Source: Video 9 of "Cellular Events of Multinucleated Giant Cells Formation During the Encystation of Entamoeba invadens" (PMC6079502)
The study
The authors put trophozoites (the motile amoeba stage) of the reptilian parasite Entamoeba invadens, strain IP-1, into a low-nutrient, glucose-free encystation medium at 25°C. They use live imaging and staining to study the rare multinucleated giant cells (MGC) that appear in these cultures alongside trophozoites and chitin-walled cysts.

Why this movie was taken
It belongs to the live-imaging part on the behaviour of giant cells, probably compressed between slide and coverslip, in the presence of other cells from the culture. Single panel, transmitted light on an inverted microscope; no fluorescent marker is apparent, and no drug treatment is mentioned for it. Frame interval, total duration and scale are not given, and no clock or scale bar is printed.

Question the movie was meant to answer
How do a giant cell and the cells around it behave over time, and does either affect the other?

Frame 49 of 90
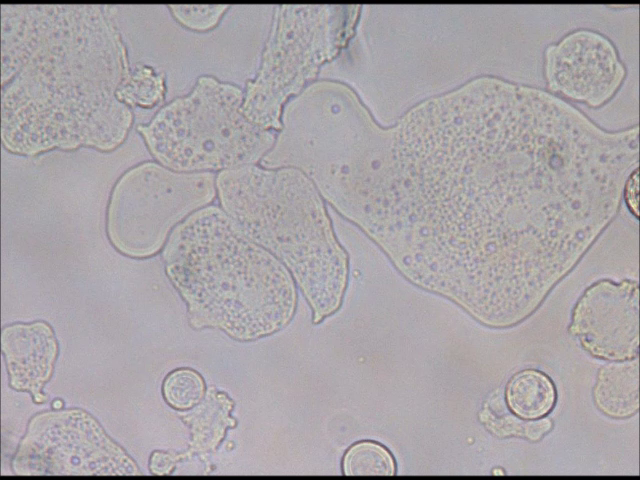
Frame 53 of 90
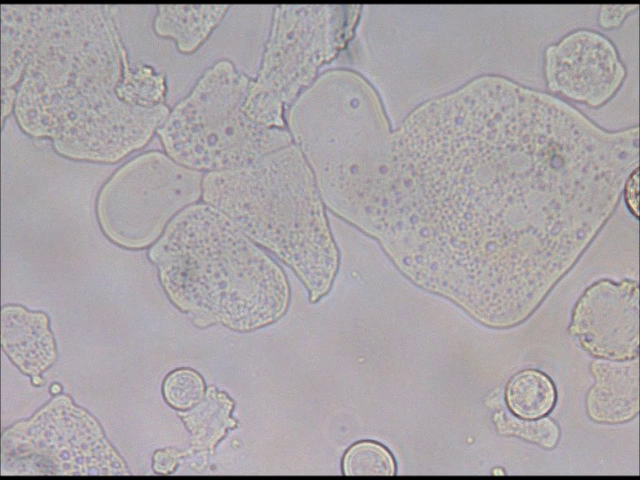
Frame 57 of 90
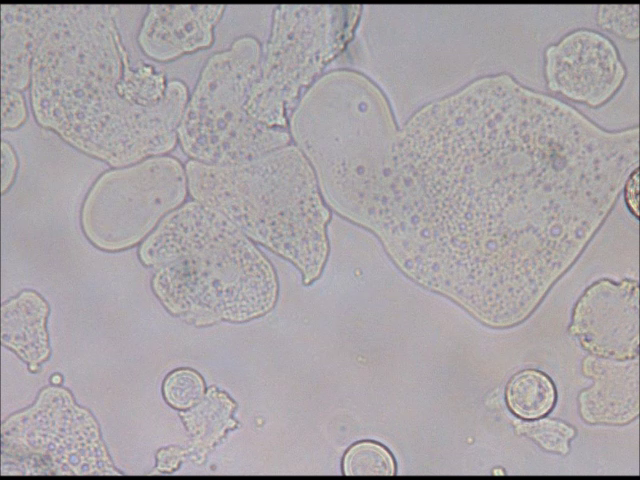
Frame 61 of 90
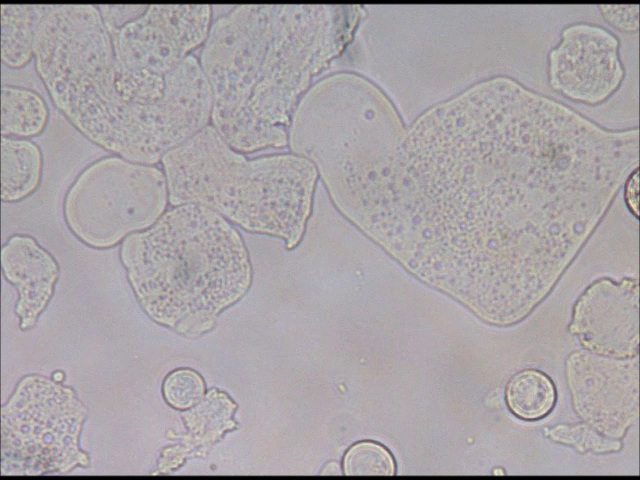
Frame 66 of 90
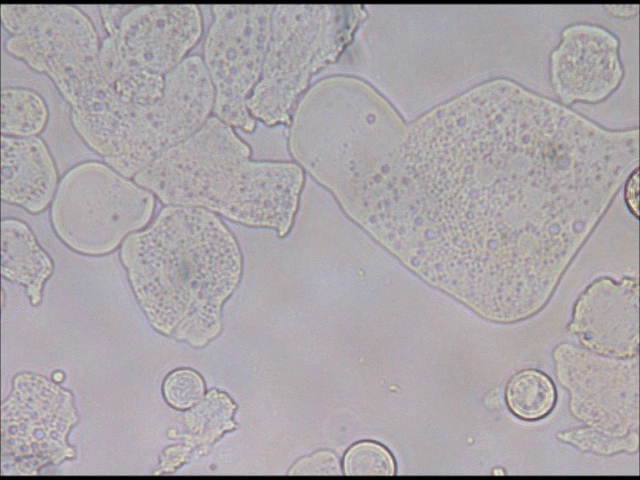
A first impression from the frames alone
The severed fragment survives as a sealed but apparently non-motile, organelle-poor cytoplast. Seen: the fragment keeps a closed rim and a few dark inclusions. It changes from a tapered bulb to an oval, a pear, a flat-faced body and a dented body, always matching the arrangement of its neighbours. No independent pseudopod is visible, and its outline stays smooth while nearby trophozoites form lobes and ruffles. Inference: it may be an anucleate by-product of splitting that keeps cortical tension but cannot polarise. Splitting would then produce non-viable cytoplasm as well as daughters. No nucleus is obvious, but without a DNA stain its absence is not established.

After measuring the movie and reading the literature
Clear fragment cut from giant amoeba stays intact
In one event, neighbouring amoebae pinch off the clear tip of a giant Entamoeba cell, and the piece keeps its size, puts out no visible arms and mostly moves as if pushed, but the movie cannot show whether it lacks a nucleus or could crawl by itself.

What cannot be tested comes first: this movie has no DNA stain, no viability probe, and no moment when the fragment is free of neighbours. Whether it lacks a nucleus, is doomed, or cannot crawl is open. Everything below concerns one fragment in ten distinct images.

A giant Entamoeba invadens cell extends a broad, clear lobe. Between frames 44 and 49 a granular companion drives across its neck, and by frames 53-61 the tip is separate. The first reader's observation holds. In all ten images the fragment is a closed body of 7034-7166 pixels, varying under 2% while it is squeezed into several shapes. It neither leaks nor swells. At four frames its selected free arc fits a circle to 0.3-0.7% of the radius, where the lobed granular neighbour departs by 6-9%. Over the whole free arc, four of ten images depart by 0.9-2.2 pixels, mainly while tapered, though no separate lobe is seen. Three inclusions keep their spacing from frame 66 on.

Two corrections matter. 'Organelle-poor' did not happen to the fragment: the lobe was clear before the cut, and the lobe the giant keeps is clear too. And 'non-motile' does not mean stationary: it travels about 1.3 diameters. In nine of nine steps it moves within 42 degrees of 'away from its contacts', and in seven of nine steps 83-100% of the ground it leaves is filled by granular cells. That favours pushing. Against it, filling falls to 50% and 76% in the last two steps, the granular cell gives a weaker but similar direction result, and neighbours following a crawler would look alike. I put mainly passive motion at 70%.

A missing nucleus is inferred only from clear contents. In stained Video_7, three of three daughters of one split carry nuclear signal, which speaks against assuming it. Smoothness is a poor marker, because the giant's own lobe looks the same. None of five other movies, on sampled sheets, shows a similar fragment.

The source paper reports assisted severing and uneven nuclei; I found no such fragment in its Results, Discussion or Figures 3-5. The nearest opened paper shows an anucleate daughter of E. histolytica with Hoechst. Cut anucleate Dictyostelium pieces bleb strongly and do not migrate; enucleated Amoeba proteus do migrate. What remains new is one measured, bleb-free, clear fragment from a giant cell: a new case of a known kind, if anucleate. DNA stain plus following an isolated fragment would decide it.

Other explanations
1) Nucleated but unpolarised daughter. For: 3 of 3 daughters in Video_7 are nucleated. Against: no nucleus-like body in clear contents, but nuclei cannot be recognised elsewhere in this movie. About 35%.
2) Active smooth-front crawling. For: 1.3 diameters travelled; less filling behind it in the last two steps; the giant's retained lobe looks as smooth by eye; the paper proposes chimneying under confinement. Against: path follows contacts in 9 of 9 steps, inclusions hold station, no leading protrusion. About 25-30% (may overlap with rivals 1 or the main reading).
3) Still joined by an unseen strand. For: a corner persists toward the neighbours. Against: none seen at f53-61, area stable, pieces separate. About 4%.
4) Dead or leaking. Against: intact rim, constant area. Metabolic state untested. About 10%.
5) Display artefact. Repeated frames inflate apparent duration but do not create the fragment. About 1%.

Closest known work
PMC2659751 (passages opened), nearest: E. histolytica division is erratic and can leave anucleate daughters, one shown with Hoechst in its Fig 5; neighbours may cut bridges. Same: Entamoeba, nucleus-free piece, help from neighbours. Differs: ordinary trophozoites, stained; here a giant E. invadens cell, unstained. What is left as new: one clear-lobe fragment followed for area, edge and inclusions.
PMC4552846 (passages opened): cut anucleate Dictyostelium pieces do not migrate but bleb vigorously; nucleate ones resume migration in seconds (citing Swanson and Taylor, not opened). Differs: no bleb seen here, cut made by other cells.
PMC12341899 (passages opened): 200 enucleated Amoeba proteus still migrate, against equating anucleate with immobile.
PMC6562445 (search abstract only): midwife division in Dictyostelium; no such fragment in the abstract.
PMC6079502: source paper.

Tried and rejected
Frame-49 automatic outline failed (3999 px), redone (7034). First ray-based roughness test on the granular cell was spoiled. Retained-lobe roughness trace caught debris in checks, so its smoothness is only visual. Granular-cell outline leaked or under-filled at f53, 57, 79 and 83, so its areas are unused and it is a weak motion control. Background patches at f53, 74 and 87 were contaminated; the clean medium reads 2.16 (f66). The whole-arc edge test weakened the 'perfectly smooth' claim in 4 of 10 images. The vacated-ground test weakened the 'pushed' claim in 2 of 9 steps. Texture ahead of the fragment before it entered (8-39% granular) was not used. Real speeds impossible: no clock or scale.

